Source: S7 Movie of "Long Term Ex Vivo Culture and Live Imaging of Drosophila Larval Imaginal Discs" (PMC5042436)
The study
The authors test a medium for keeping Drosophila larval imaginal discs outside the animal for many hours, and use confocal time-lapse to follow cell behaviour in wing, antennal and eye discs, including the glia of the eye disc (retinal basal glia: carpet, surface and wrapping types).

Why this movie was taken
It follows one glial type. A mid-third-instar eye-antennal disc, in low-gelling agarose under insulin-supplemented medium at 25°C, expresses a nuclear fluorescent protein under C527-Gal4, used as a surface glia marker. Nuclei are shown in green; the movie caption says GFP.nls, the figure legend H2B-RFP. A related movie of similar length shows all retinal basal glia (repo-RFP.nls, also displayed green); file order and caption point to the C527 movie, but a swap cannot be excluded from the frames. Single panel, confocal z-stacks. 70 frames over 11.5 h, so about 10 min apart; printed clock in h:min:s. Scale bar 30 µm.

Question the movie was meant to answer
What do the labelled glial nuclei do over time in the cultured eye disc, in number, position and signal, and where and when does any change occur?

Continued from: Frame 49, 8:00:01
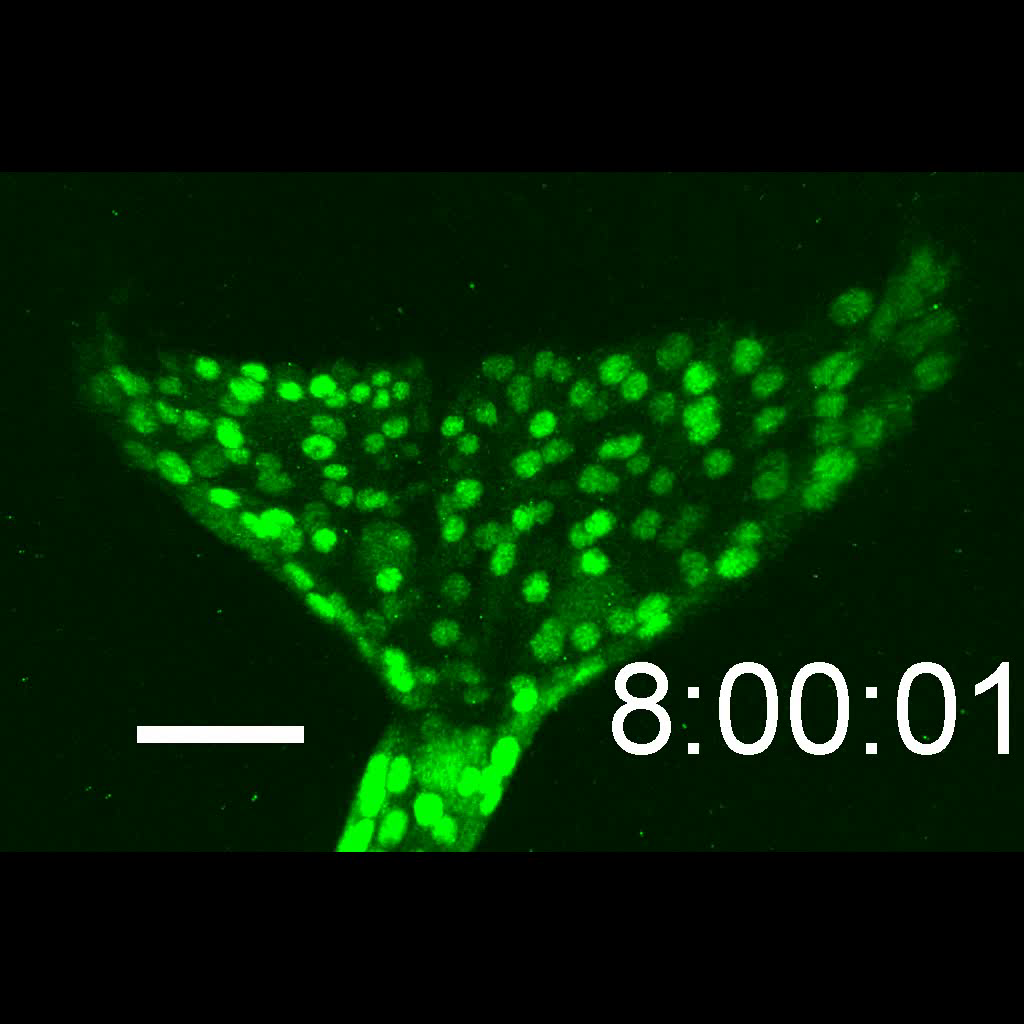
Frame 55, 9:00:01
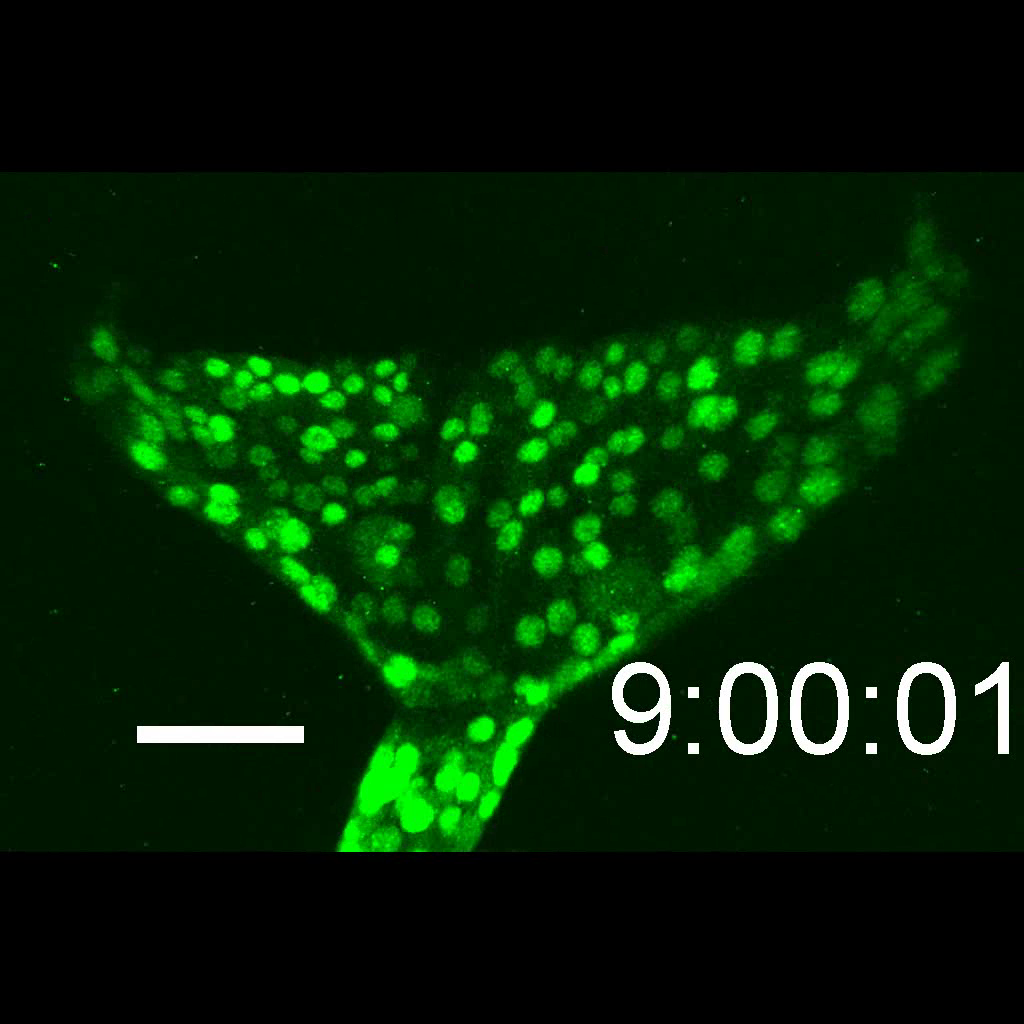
Glia are still both dividing and migrating at nine hours. The stalk cloud was a mitosis: by 8:20 two compact nuclei stood in its place, in this reporter and in the pan-glial one. One sister moved up to the stalk mouth, while the other stayed behind, so the reservoir renews itself. At the front, one nucleus dispersed at 8:20 and left two small nuclei by 8:40, and another, beside the nucleus-poor midline strip, has been a rounded cloud since 8:50. On the margin beside the long-arm carpet cell, a nucleus still compact at 8:40 dispersed at 8:50, and that cloud is now stretched along the disc edge, with no distinct daughters yet.

Migration comes in bursts: one of two touching bright nuclei just ahead of the carpet nucleus ran about 8 µm toward the front by 8:30, then slowed sharply, while its partner hardly moved. Two marginal nuclei parted abruptly around 8:40, apparently one outward and one back toward the stalk, so movement is probably not strictly one-way. The long-arm carpet nucleus, intact and large, shifted about 5–6 µm outward toward its margin after a long still period, while its partner moved only 1–2 µm. The front itself barely advanced.

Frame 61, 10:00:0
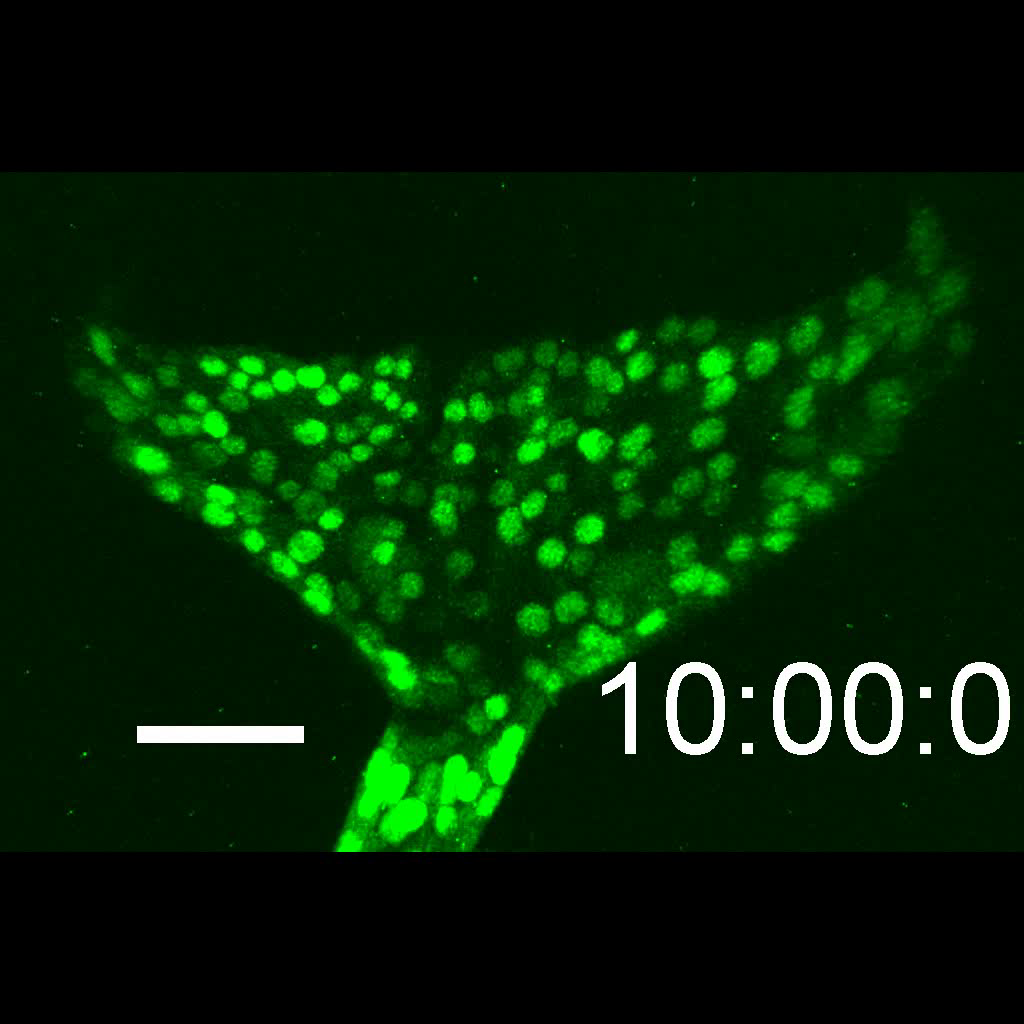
The surface glia are dividing at the front and margin while a stalk-born cell enters the disc. The marginal cloud beside the long-arm carpet cell resolved into separate nuclei by 9:10–9:20, including daughters about 10 µm apart. Farther out, a compact nucleus dispersed at 9:10, its cloud stretched along the edge at 9:20, and smaller nuclei have since replaced it. At the front, the cloud beside the midline strip became two nuclei by 9:20. A mid-field nucleus near the front swelled and dimmed at 9:30–9:50, and two small bright nuclei now stand there, so it divided too.

The daughter born in the stalk at 8:20 left the mouth and reached the disc base by about 9:20, the most direct sign so far of the reservoir feeding the disc. It probably then turned back about 4 µm at 9:50 and is the bright nucleus now just outside the mouth. A marginal nucleus behind the long-arm carpet nucleus ran about 7 µm outward by 9:30, then stalled, again migrating in bursts. That carpet nucleus moved another 4–5 µm outward although the front hardly moved, so carpet position and front position are not tightly coupled. Both carpet nuclei stay intact.

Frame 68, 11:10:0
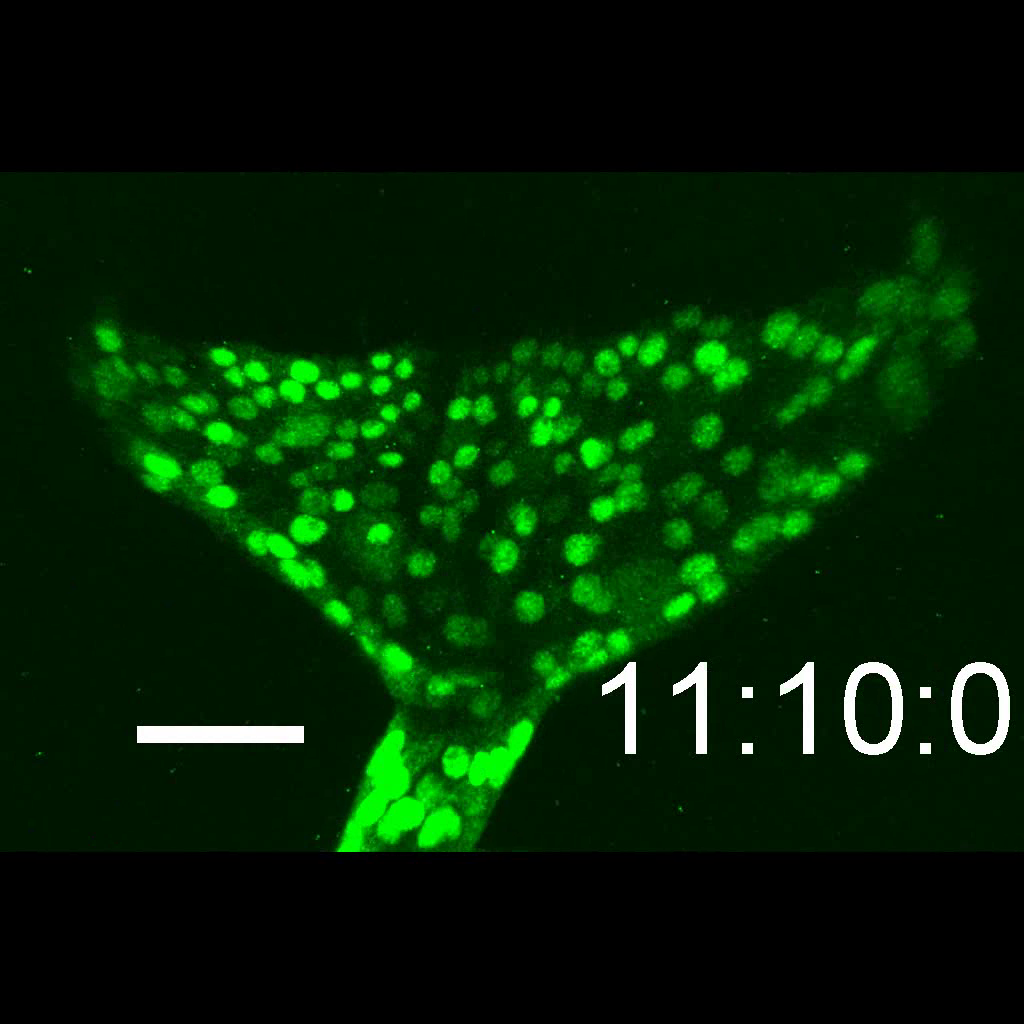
The surface glia are still dividing and moving after eleven hours. On the short-arm carpet cell's side, a bright interior nucleus about 6 µm wide has become a dimmer cloud roughly 9 µm long, probably at mitotic entry; no daughters have formed. Near the mid-front, two small, equally bright nuclei have stood side by side since 10:40. They are the daughters of the cell that dispersed at 9:30–9:50, which lay one behind the other at 10:00 and then swung into line with the front.

Movement is again stop-and-go. The marginal nucleus beside the long-arm carpet cell slipped back slightly, jumped about 5 µm outward between 10:20 and 10:40, paused, then closed on the pair ahead. In mid-field, another nucleus retreated about 6 µm toward the stalk by 10:50 while a bright nucleus nearby stayed put, strengthening the case for two-way movement. The bright nucleus from the stalk mouth crossed about 10 µm, mostly sideways along the disc base, so entry does not lead straight toward the front.

The front barely advanced, the carpet nuclei stay intact and now hardly move, and the stalk remains packed and bright, so the culture still sustains the population.

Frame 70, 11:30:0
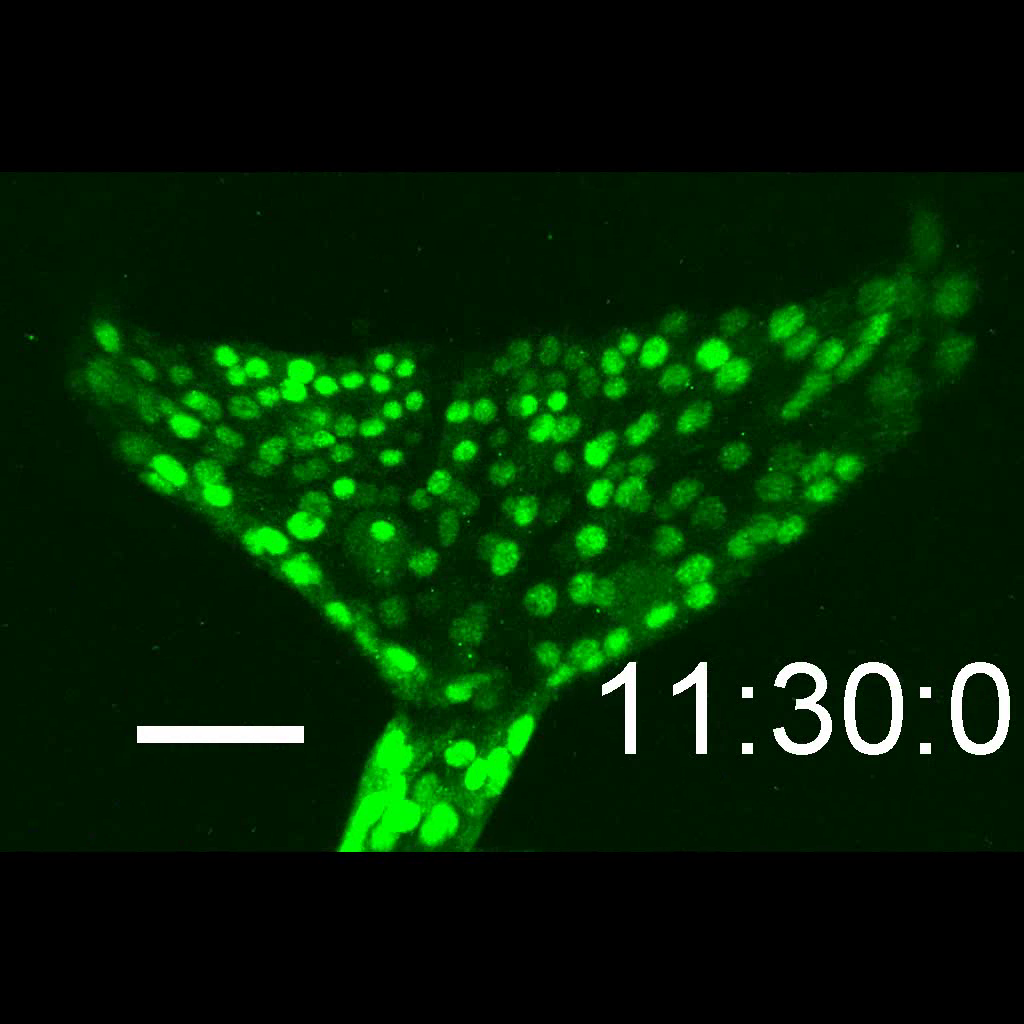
The glia keep dividing and shuffling to the end of the culture. On the short-arm carpet cell's side, the dim cloud at 11:10 persists faintly at 11:20, and several small, dimmer nuclei now occupy its place. They probably include its daughters; the pan-glial reporter dispersed there at the same time, which supports mitosis, though neighbours prevent firm pairing.

The marginal nucleus beside the long-arm carpet cell reversed, slipping about 4 µm toward the stalk by 11:20 and then stopping. Nuclei just ahead shifted back only about 2 µm, so tissue movement may explain part of this retreat. The bright stalk-mouth nucleus moved about 3 µm across the disc base, while stalk nuclei separated and rearranged.

The front held its position, both carpet nuclei remain intact and the reporter shows no general fading. Over 11.5 h the disc gained roughly 45% more detectable labelled nuclei while the field they occupy grew by about 60%, so division and entry from the stalk enlarged the glial field without packing it more tightly. The front advanced mainly early, perhaps because retinal differentiation slowed; that is a guess, since neither furrow nor axons are marked.

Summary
Retinal basal glia enter the eye disc from the optic stalk, spread beneath the retina and, in other work, support and wrap photoreceptor axons. In this explant, C527-labelled glia already fanned out from a packed stalk at 0:00. The front then moved about 15–18 µm away from the stalk, somewhat more toward the longer arm, roughly half of it by 4:00 and very little after 9:00. Glia kept dividing throughout: reporter dispersed from a nucleus, the cloud often stretched, and two nuclei re-formed within about 20–30 min. About a dozen such divisions are clear, spread over the front (0:20–0:40, 5:30–6:00, 7:20–7:50, 8:20–8:40, 8:50–9:20, 9:30–10:00), interior (2:30–2:50, 4:20–5:00, 5:10–5:40, 5:20–5:30, 5:50–6:20), margin (8:50–9:20) and stalk (8:00–8:20). One stalk-born daughter reached the disc base by 9:20 and later moved sideways along it. Other nuclei moved in bursts along the margins or slid past neighbours, sometimes turning back. Two large carpet nuclei never divided.

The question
Largely answered. Detectable disc nuclei rose from about 80 to about 120, although overlap, depth and haze resolving at the tips make counts approximate. The occupied field grew by about 60%, so typical spacing hardly changed: the population expanded rather than condensed. Nuclei spread outward chiefly before 7:00, with stop-and-go movement to the end. Small nuclei kept strong signal, those near the front brightening most, while the stalk stayed brightest. The companion movie S6 shows the same disc with the pan-glial repo reporter, more nuclei and much brighter carpet nuclei, so this is the C527 channel, and mitotic dispersal means an NLS reporter, GFP.nls, rather than H2B. Dispersal in both reporters confirms several divisions. Full lineages and the relative contributions of division and recruitment remain unsettled.

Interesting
1. The two carpet nuclei each ended about 11–13 µm from their starting points, but not together and not with the front. One moved mostly by 1:30; the other first went about 5 µm toward the midline, then moved about 9–10 µm outward between 7:00 and 10:00, when the front had nearly stopped. This argues against a single coupled sheet; the cause is unknown. Carpet membrane and retinal markers, with ablation of one carpet cell, would test it.

2. The longer-arm carpet nucleus lost more than half of its C527 signal while its repo signal stayed very bright, and many front nuclei brightened. Driver activity may fall in carpet cells and rise in migrating glia. Confidence is moderate, because overlapping nuclei contribute and the repo signal is near saturation. Measuring single z-planes against an unsaturated constitutive nuclear marker would test it.

3. A narrow strip at the mid-front stayed poor in C527-labelled nuclei from the start, yet the pan-glial reporter shows about as many glial nuclei there as beside it. The strip is therefore a zone of glia with low C527 activity, not an empty gap. They may be wrapping glia or cells becoming so, near where the two carpet sheets are reported to meet (PMC7595039); that is a guess. Adding Mz97 or Cut and carpet membrane markers would distinguish these.

